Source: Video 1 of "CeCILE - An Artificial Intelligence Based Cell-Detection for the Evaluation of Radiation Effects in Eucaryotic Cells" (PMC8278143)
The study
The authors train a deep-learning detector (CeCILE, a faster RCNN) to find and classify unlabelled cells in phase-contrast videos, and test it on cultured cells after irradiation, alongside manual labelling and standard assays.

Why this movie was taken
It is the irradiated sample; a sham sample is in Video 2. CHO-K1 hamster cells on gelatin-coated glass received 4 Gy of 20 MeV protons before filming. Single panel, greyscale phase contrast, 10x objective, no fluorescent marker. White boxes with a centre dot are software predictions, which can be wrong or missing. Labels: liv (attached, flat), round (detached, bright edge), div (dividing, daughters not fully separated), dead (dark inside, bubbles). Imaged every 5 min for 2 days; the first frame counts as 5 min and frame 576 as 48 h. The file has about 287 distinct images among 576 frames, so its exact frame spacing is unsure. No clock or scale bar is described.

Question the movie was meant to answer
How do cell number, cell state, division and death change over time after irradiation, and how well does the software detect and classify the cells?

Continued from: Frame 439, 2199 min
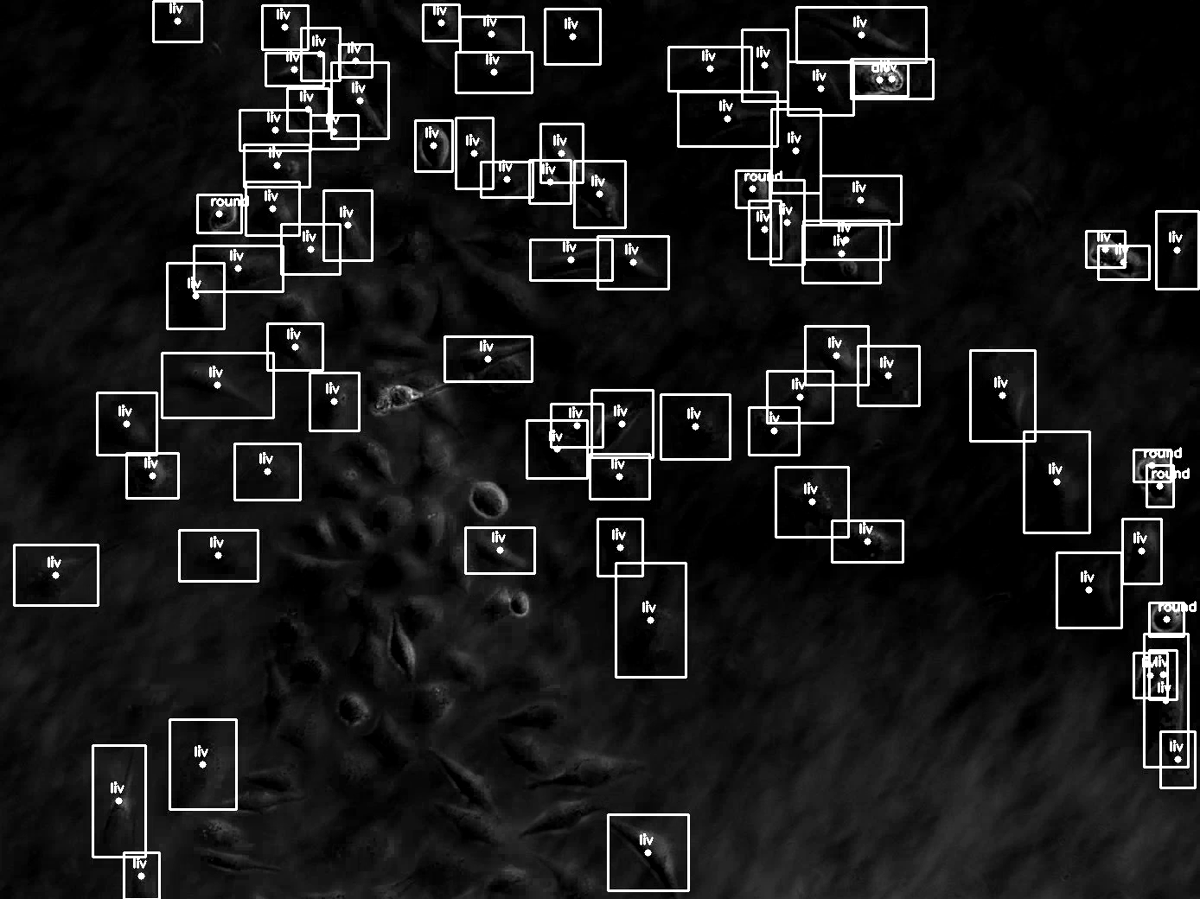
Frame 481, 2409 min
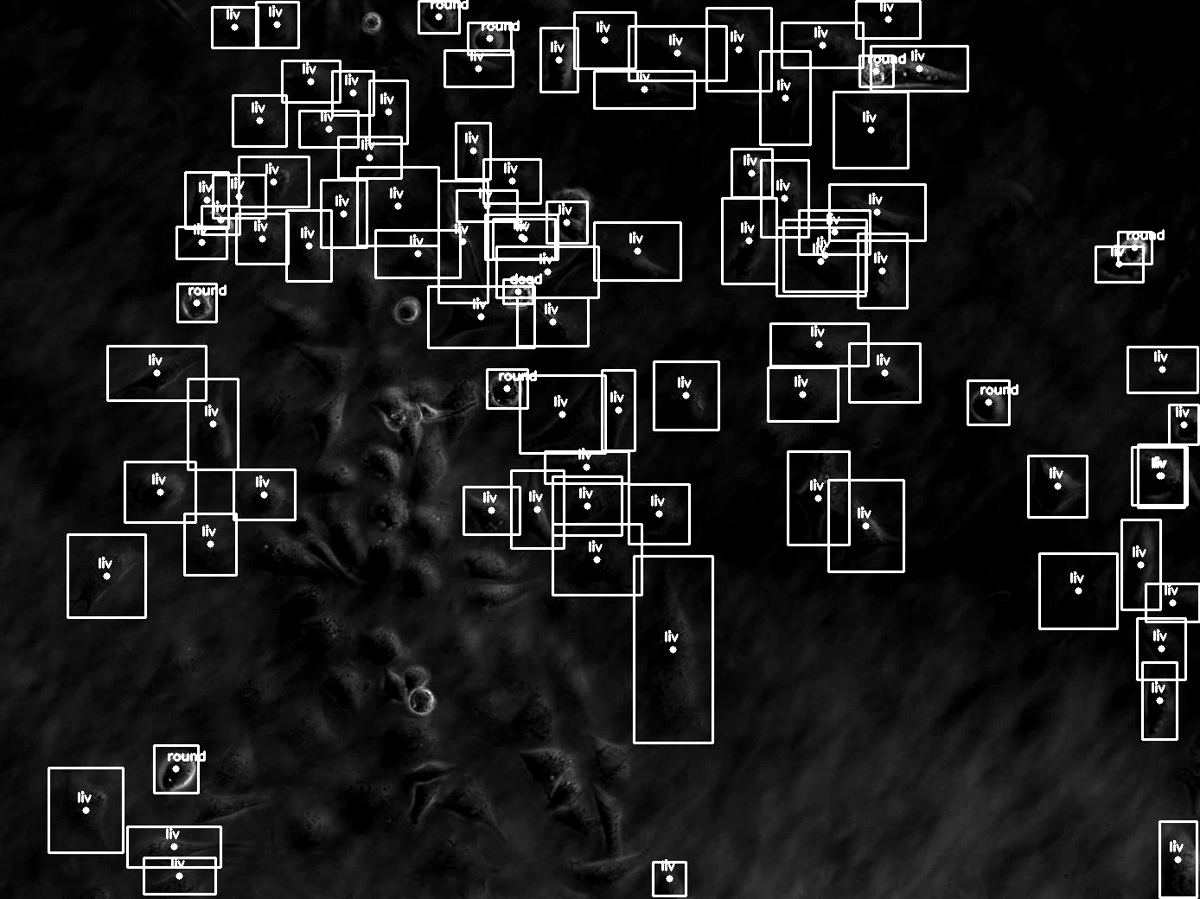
Most cells still complete mitosis, but one now gives the clearest sequence of death so far. Above and right of the irregular central body, a cell with long branching processes at 2269 min contracts to a bright-edged body by 2304, turns bubbly by 2339 and is a small granular remnant labelled dead from 2374 to 2409, with no daughters. That sequence fits caspase-driven, actomyosin-powered contraction and blebbing. Persistent DNA damage or a failed mitosis could have triggered it, but neither is visible.

The central body throws out several unequal lobes at 2304 min, then becomes knotted again. Blebbing fits better than multipolar division, because no lobe visibly becomes an attached cell.

I count at least six likely divisions. The large cell right of the bottom group is flat at 2199 min, round at 2234 and apparently two by 2269. In the lower right of the bottom group, one cell round at 2234 is two by 2269 and its neighbour, round at 2269, is double by 2289. A round cell right of the central cluster is two by 2234. Another bottom-group cell rounds by 2339 and is two touching bodies by 2374, and one nearby rounds by 2374 and is double at 2409. Several others have newly rounded, so more mitoses may follow. The isolated upper-right cell remains unresolved.

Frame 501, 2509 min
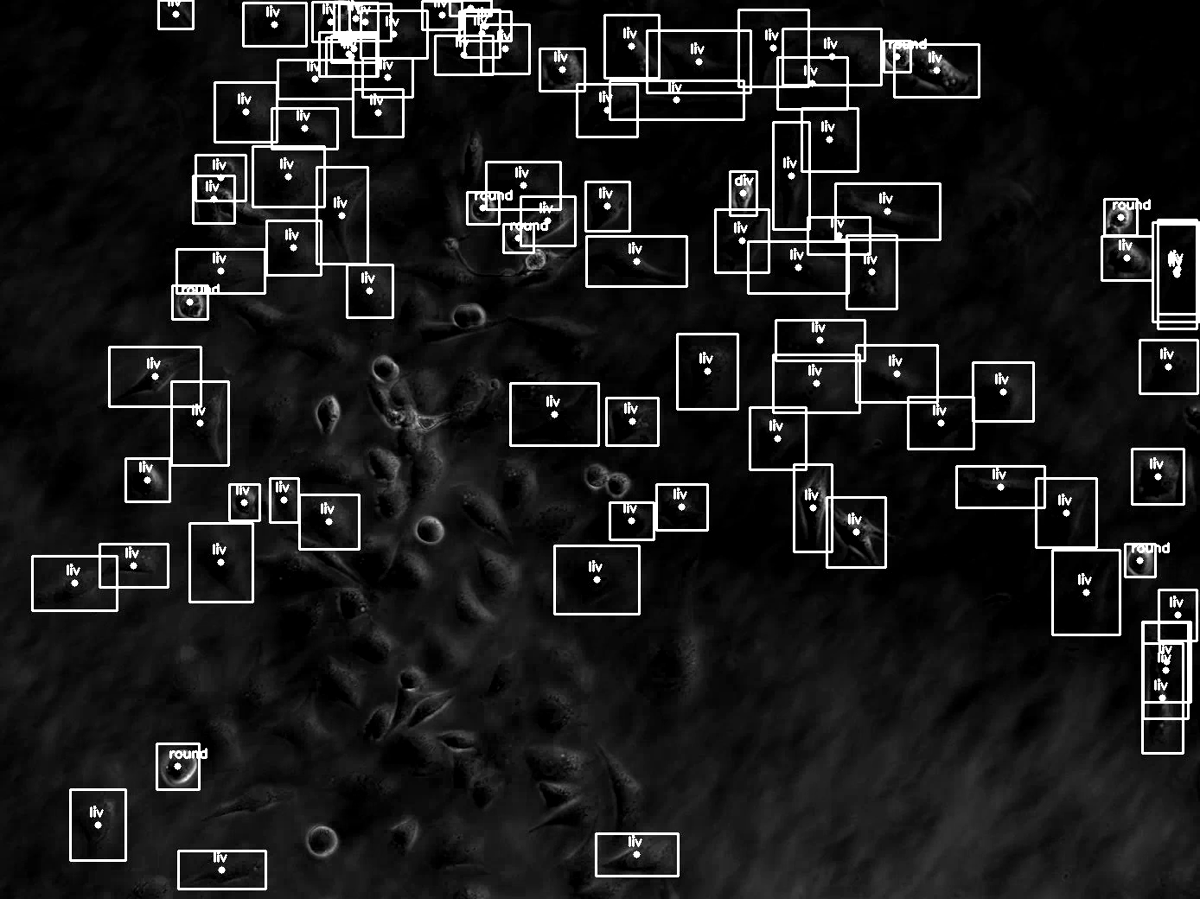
Mitosis stays frequent, with at least eight likely divisions in 100 minutes. The larger population, and perhaps second-cycle cells arriving together, could both contribute. Most cells divide briskly. The flat cell to the right of the central cluster is still attached at 2474 min, round by 2494 and two touching cells by 2509. Its lower neighbour rounds by 2459, pinches in two by 2474 and then spreads. In the right-hand group, one cell goes from flat at 2409 to two attached daughters at 2444. Checkpoint delay must be short in these cells, although segregation errors would not show here.

Several central and bottom-group cells have newly rounded, unboxed, including one touching the upper side of the knotted central body. The round lower-left cell has stayed unsplit for 100 minutes, perhaps delayed in mitosis.

The granular remnant never respreads, which supports death. It shifts upward trailing thin strands, probably towed by crawling neighbours, though its dead label disappears. The knotted central body remains unresolved.

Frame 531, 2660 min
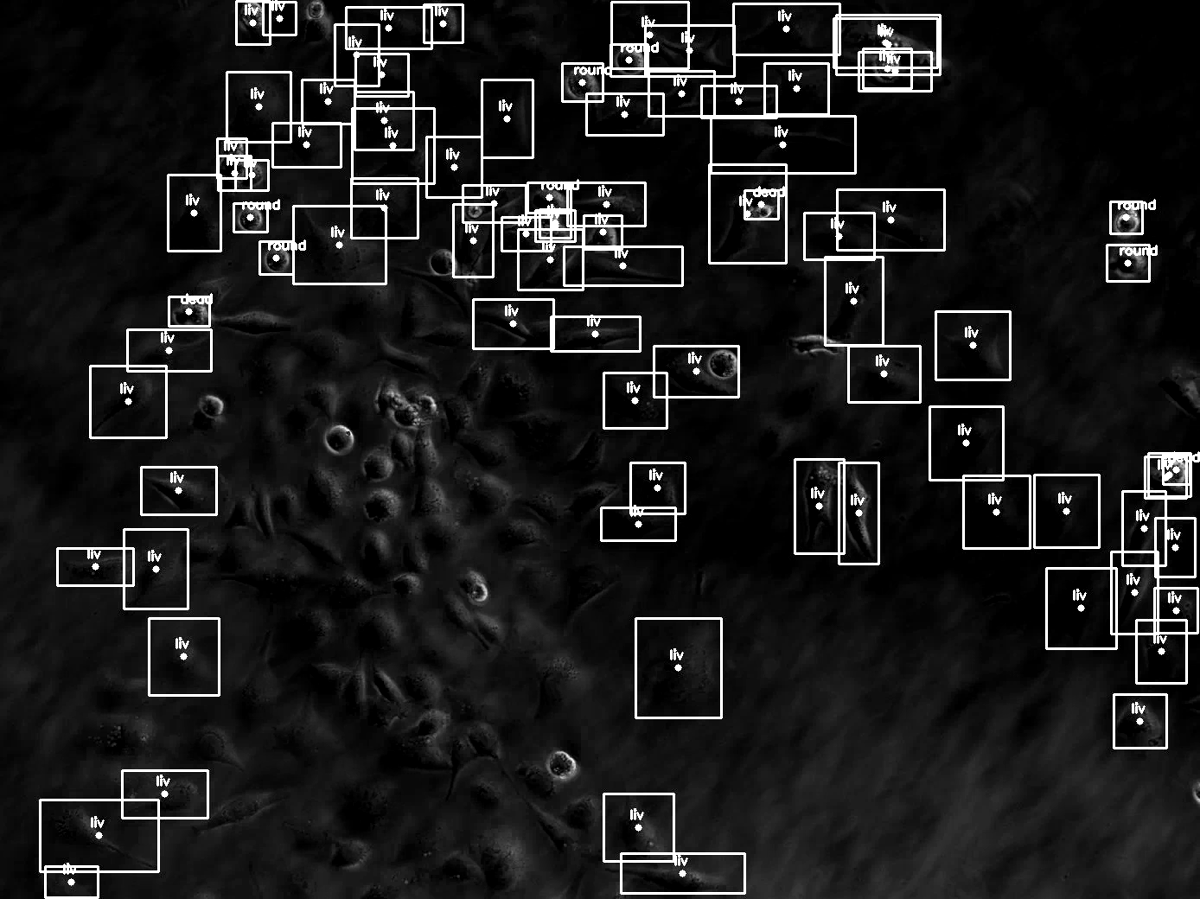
Mitosis continues at a high rate, with at least eight likely divisions in 150 minutes, so two days after damage many cells still satisfy the spindle checkpoint and cleave. The tapered cell left of the knotted central body is two touching cells by 2534 min and spreads afterward. Above and right of the knot, another is round at 2534 and paired at 2559. The round cell touching the knot's upper side is two bodies by 2534 and flattens, so at least one cell in contact with the knot divides normally. A bottom-group cell rounds by 2559 and is double by 2584. The delayed lower-left cell finally splits by 2559, so its long rounding was slow mitosis or weak adhesion, not permanent arrest.

A neighbour joined to the knot by a strand rounds by 2559 and becomes two touching cells by 2584. Whatever the strand is, it did not prevent cytokinesis. The knot itself stays lobed without clear daughters, so blebbing, failed division or several crowded cells remain possible.

The compact upper-right body labelled div through 2559 is called dead from 2610, with no clear daughters; death is plausible. Several cells have newly rounded, including an upper-central one and bubbly-looking ones right of the cluster and in the bottom group, whose fate is open.

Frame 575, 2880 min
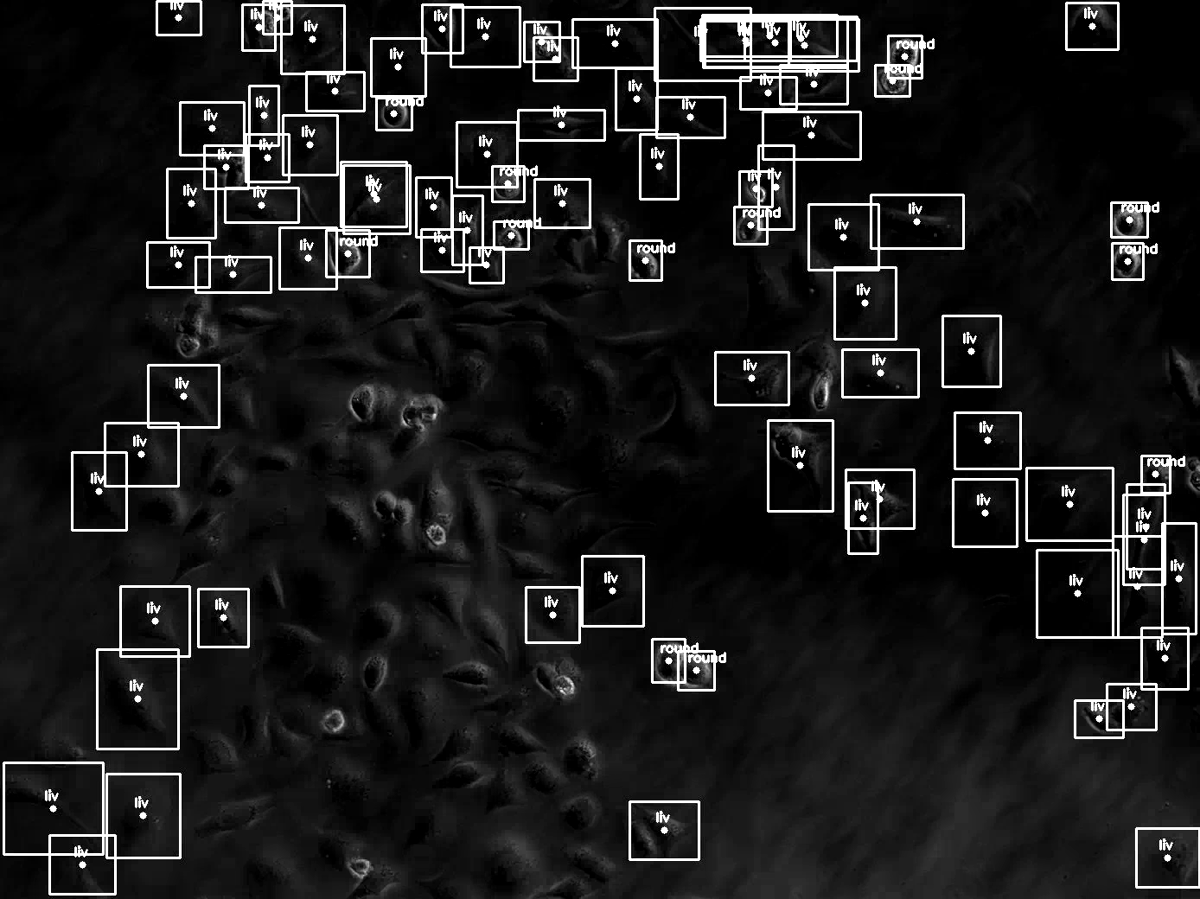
At 48 h the irradiated population is still proliferating. I count at least six likely divisions in 220 minutes, so in many cells the spindle checkpoint is satisfied and cleavage is completed, whatever damage their chromosomes carry. The large spread cell right of the bottom group is flat at 2770 min, round by 2825 and two touching cells at 2880. Below it, another rounds by 2770 and is paired by 2805. The bright round cell left of the knot gives two elongated cells by 2695.

One upper-central cell instead probably dies. It rounded by 2660, turns bubbly by 2695 to 2705 and is still a granular, unsplit body at 2880, with dead labels that come and go. Blebbing for almost three hours without daughters fits apoptosis, possibly after a failed mitosis, but the trigger is not visible. The bubbly cells I left open right of the cluster and in the bottom group lose their rounding without an obvious remnant, favouring mitosis or respreading over death.

The knot lengthens into a chain by 2770 and separates into two bright bodies by 2845. Abnormal late division, fragmentation or a rounded neighbour remain possible. The compact upper-right body loses its dead label, weakening that death. Two isolated right-hand cells stay round, perhaps poorly attached.

Roughly 85 boxes against 44, with many dense-region cells missed, support net growth. Clear deaths are few, and with genome damage invisible, this cannot show lasting survival.

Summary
Attached CHO-K1 cells crawl on gelatin, round up to divide, and flatten again as daughters, so shape reports attachment and mitosis but not DNA damage. At 5 min, about 44 boxes marked a sparse population. Over the first 10 h or so I saw few divisions, while many cells were rounded and later respread. Divisions then increased, with about seven likely ones between 1277 and 1347 min and at least eight between 1808 and 1928 and between 2409 and 2509 min. Many cells rounded and split within 20 to 40 min, so spindle checkpoint, furrow and re-adhesion machinery still worked; a minority stayed rounded for 100 min or more. Death was rare. A right-edge cell collapsed within five minutes near 450 min, a branched cell contracted, blebbed and left a granular remnant between 2269 and 2409, and an upper-central cell rounded by 2660 then blebbed until the end. By 2880 min the population had grown severalfold, with about 85 boxes plus many unboxed cells.

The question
The movie answers this partly. Cell number clearly rises (compare 5, 1157, 2199 and 2880 min); most cells stay attached, with brief rounding around division. Division is infrequent early and common from about 1150 min. Death is uncommon. The matched sham changes the reading: its boxes are just as flat for the first 12 h (about 3% gain, against 7% here) and rise by the same factor, about 1.4, by 24 h. A radiation-specific G2 delay is therefore not demonstrated by these counts, and both dishes may be recovering from plating or handling. In other work, CHO cells given 3 Gy of X-rays made their first division 4.4 h later than sham cells on average, and 30% of irradiated cells showed fusion of daughters (PMC10742313); such fusions could be missed here. Lasting survival is untested.

The software finds isolated attached cells well but misses many crowded ones (1538, 2199, 2880 min), so boxes undercount growth; this first version could detect at most 100 cells (PMC10742313), which probably contributes. It rarely labels divisions, correctly at 1538 min, stacks duplicates, gives dead labels that often revert, and at 636 min called an empty-looking sac dead. Accuracy needs manual annotation.

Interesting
The early lull appears in both dishes. It could be a shared recovery lag that masks a G2 block, or the block may be small. Later divisions looked uneven, but counts are small and some apparent lulls were undercounts, so I have little confidence in waves. FUCCI reporters and lineage tracking in both dishes would separate these.

Rounding varied from about 20 min to many hours. One left-margin cell stayed round for over 33 h and then spread, and an upper-left cell that had been mostly round for hours divided at 621 min, so long rounding often means weak attachment. Some slow cells may instead carry misattached chromosomes that keep the checkpoint active. I am confident of the variation, not its cause. H2B imaging with a damage marker such as 53BP1, plus brief MPS1 inhibition, would separate these.

The central knot began as a cell that rounded at 1478 min and blebbed five minutes later, and a lobed or knotted body persisted there for over 20 h. It grew larger from about 2099 min, one cell touching it divided by 2534, and a neighbour joined by a strand divided by 2584. It may be a dead cell held among living neighbours, failed cytokinesis or slow blebbing. Persistence is fairly secure; identity is not. Membrane and H2B labels with a caspase reporter would show which, and whether the strand is a cytokinetic bridge.

